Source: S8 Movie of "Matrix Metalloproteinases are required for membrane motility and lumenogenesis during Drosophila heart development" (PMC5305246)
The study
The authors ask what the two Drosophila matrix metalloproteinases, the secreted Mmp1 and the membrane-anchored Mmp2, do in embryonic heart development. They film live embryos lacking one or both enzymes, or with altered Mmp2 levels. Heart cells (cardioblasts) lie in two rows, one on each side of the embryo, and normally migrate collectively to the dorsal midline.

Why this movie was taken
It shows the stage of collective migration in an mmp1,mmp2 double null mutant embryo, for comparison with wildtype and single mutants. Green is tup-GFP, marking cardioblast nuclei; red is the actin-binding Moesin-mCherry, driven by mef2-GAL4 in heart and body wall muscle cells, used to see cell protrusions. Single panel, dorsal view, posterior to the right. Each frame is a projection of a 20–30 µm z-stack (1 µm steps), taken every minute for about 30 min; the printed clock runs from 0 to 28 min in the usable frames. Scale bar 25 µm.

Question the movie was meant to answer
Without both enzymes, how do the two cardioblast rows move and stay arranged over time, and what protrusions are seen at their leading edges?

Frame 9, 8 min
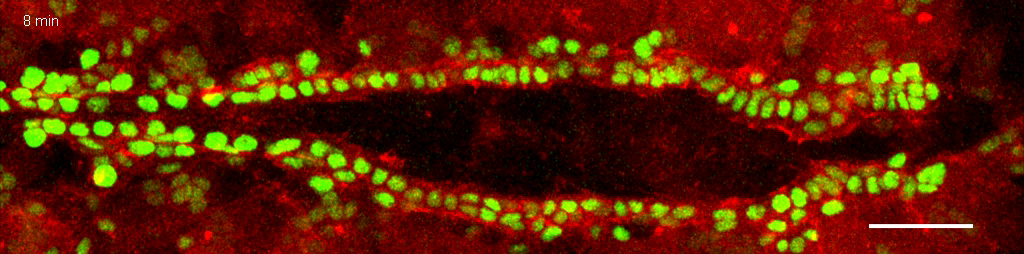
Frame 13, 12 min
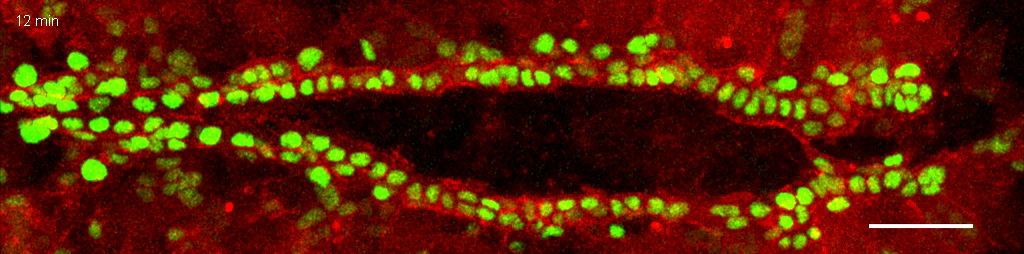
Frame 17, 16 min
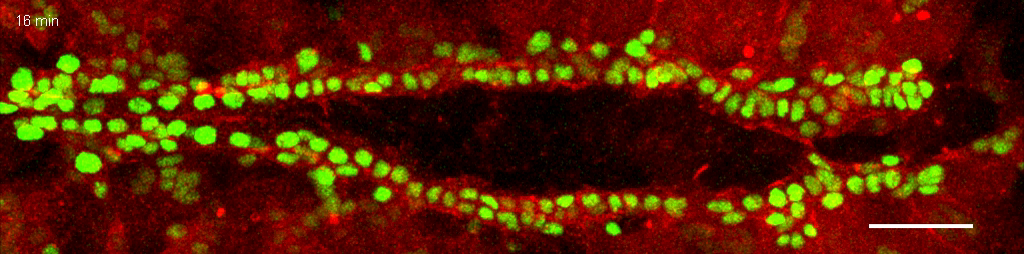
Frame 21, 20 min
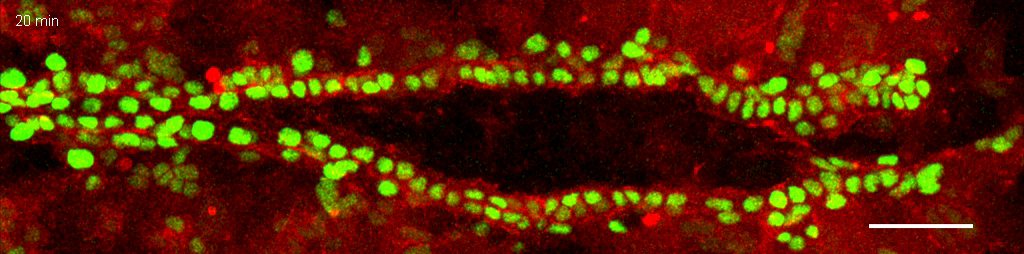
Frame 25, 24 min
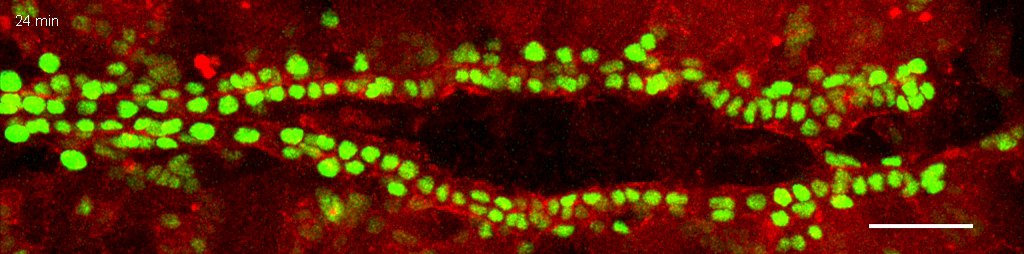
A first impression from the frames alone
Lateral tup-positive cells slide anteriorly past the cardioblast rows, two to four times as far as the row cells. Tracked in the close-ups from 8 to 28 min, an isolated bright nucleus lateral to one anterior row moves roughly 12 µm anteriorly. The dim cardioblast-row nucleus on that side moves only about 3 µm. A second bright lateral nucleus on the same side moves about 8 µm. On the opposite side a large round nucleus moves about 9 µm while its row moves about 5 µm. The earlier notes treat the anterior slide as a shared drift and say cells mostly keep their neighbours. These tracks instead show shear between the rows and flanking cells on both sides, which a rigid shift of the embryo cannot produce in a single plane. Possible causes (guesses) are head involution pulling overlying or lateral tissue forward, active migration of pericardial-type or other tup-expressing cells, or weak coupling between flanking cells and cardioblasts when matrix is not cleaved. Cells at different depths could also slide differently during an embryo roll or pitch.

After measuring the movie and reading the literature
Cells beside fly heart slide forward normally
Two clearly followed large cells beside the front of the heart slid forward past the heart rows in a double-mutant fly embryo, but similar cells did the same in the normal embryo, and forward migration of one known heart-side cell type is already published.

Three tests that would settle cause could not be run: depth (the movie is a projection), cell identity (no Eve or wing heart marker) and tissue carriage (no epidermal tracks). One test that could be run went partly against me: selecting isolated bright lateral tracks automatically gave forward excess in 1 of 1 in the double mutant and 3 of 3 in wildtype, but only 2 of 5 in mmp1 and 2 of 5 in mmp2. Some of those tracks look like linking errors, but that is my inference.

What is seen is narrower than the title. After the stack break at frame 9, 2 of 2 securely followed large nuclei, one per side, slide forward past their rows. The upper moves 12.4 um while nearby row nuclei move 2.2 to 3.9 um; the lower moves 9.2 um while its row moves about 4 to 5 um. Each overtakes a row nucleus. A third, the reader's 8 um nucleus, merges with a neighbour and cannot be settled. Other lateral nuclei do not slide: 81 and 119 near the front, 149 and 17 further back, and the automatic lateral median is near zero.

The control is decisive for the interpretation. In wildtype 5 of 5 hand-chosen large lateral nuclei move forward, exceeding their rows by 0.18 to 0.41 um/min; in mmp1 5 of 5 and mmp2 3 of 3 do so by 0.45 to 0.84. These were chosen by eye, so they show that the slide occurs, not how common it is. It also occurs in the overexpression movie but was not clear in the RNAi movie. Failure to cleave matrix is therefore not needed to explain it.

The likely cause is ordinary migration of pericardial cells. PMC5825839 tracked wing heart precursors leaving the heart anteriorly and PS6 cells moving dorsally with a slight anterior slant, and used Tup-GFP for the anterior heart. The match rests on place and direction. Passive towing during head involution is the main rival and is not excluded.

The source paper does not report the slide: Fig 5, Fig 6, S2 Fig and S2 Table concern cardioblast velocity and protrusions. The remaining novelty is small: two such nuclei still slide without either enzyme in one embryo, where the paper finds cardioblast migration slowed.

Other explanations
1) Passive carriage by head involution or overlying tissue: about 25%. For: the whole anterior end drifts forward (x<260, about -19.6 px), cells may lie at another depth. Against: nuclei 81 and 119 nearby and most other lateral tracks do not run ahead. Not excluded.
2) Pitch or roll: about 7%. For: projected data, different depth. Against: no excess at x>300, same direction in other embryos. Cannot be fully tested without z.
3) Weak coupling because matrix is not cleaved: about 4%. Against: wildtype slides too, excess 0.18-0.41 against about 0.2-0.45 um/min in the double mutant.
4) Tracking error for the two secure nuclei: about 4%; both were also followed by eye.

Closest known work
PMC5825839 (opened; its movies not seen): live tracking at stages 14-16; wing heart precursors detach and migrate anteriorly, PS6 pericardial cells move dorsally with slight anterior orientation, PS2/PS3 cells posteriorly; Tup-GFP used for the anterior heart. Same: region, broad stage, direction. Different: no Mmp mutants, other markers for tracking, and identity is only inferred here. PMC11698496 (passages): lymph gland niche migrates as a tight collective beside cardioblasts; fits less well. PMC5305246 (source, opened): no report of it. What is left as new: only that two such nuclei still slide in one mmp1,mmp2 embryo.

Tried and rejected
Rigid in-plane drift (rows measured beside each cell; rejected). Double-mutant-specific decoupling (wildtype slides; rejected). Shear of lateral tissue in general (rejected). Frame 8/9 break as cause (all measurements later; rejected). Automatic large-nucleus selection: agrees in double and wildtype, weak in mmp1 and mmp2 (2 of 5 each), with linking errors. Nuclear area by threshold unusable because nuclei merge. Track 37 left unresolved. Genotype ranking not made: one embryo each, differing age and framing. Tests that could not be run: z position, Eve or lineage marker, epidermal tracks.

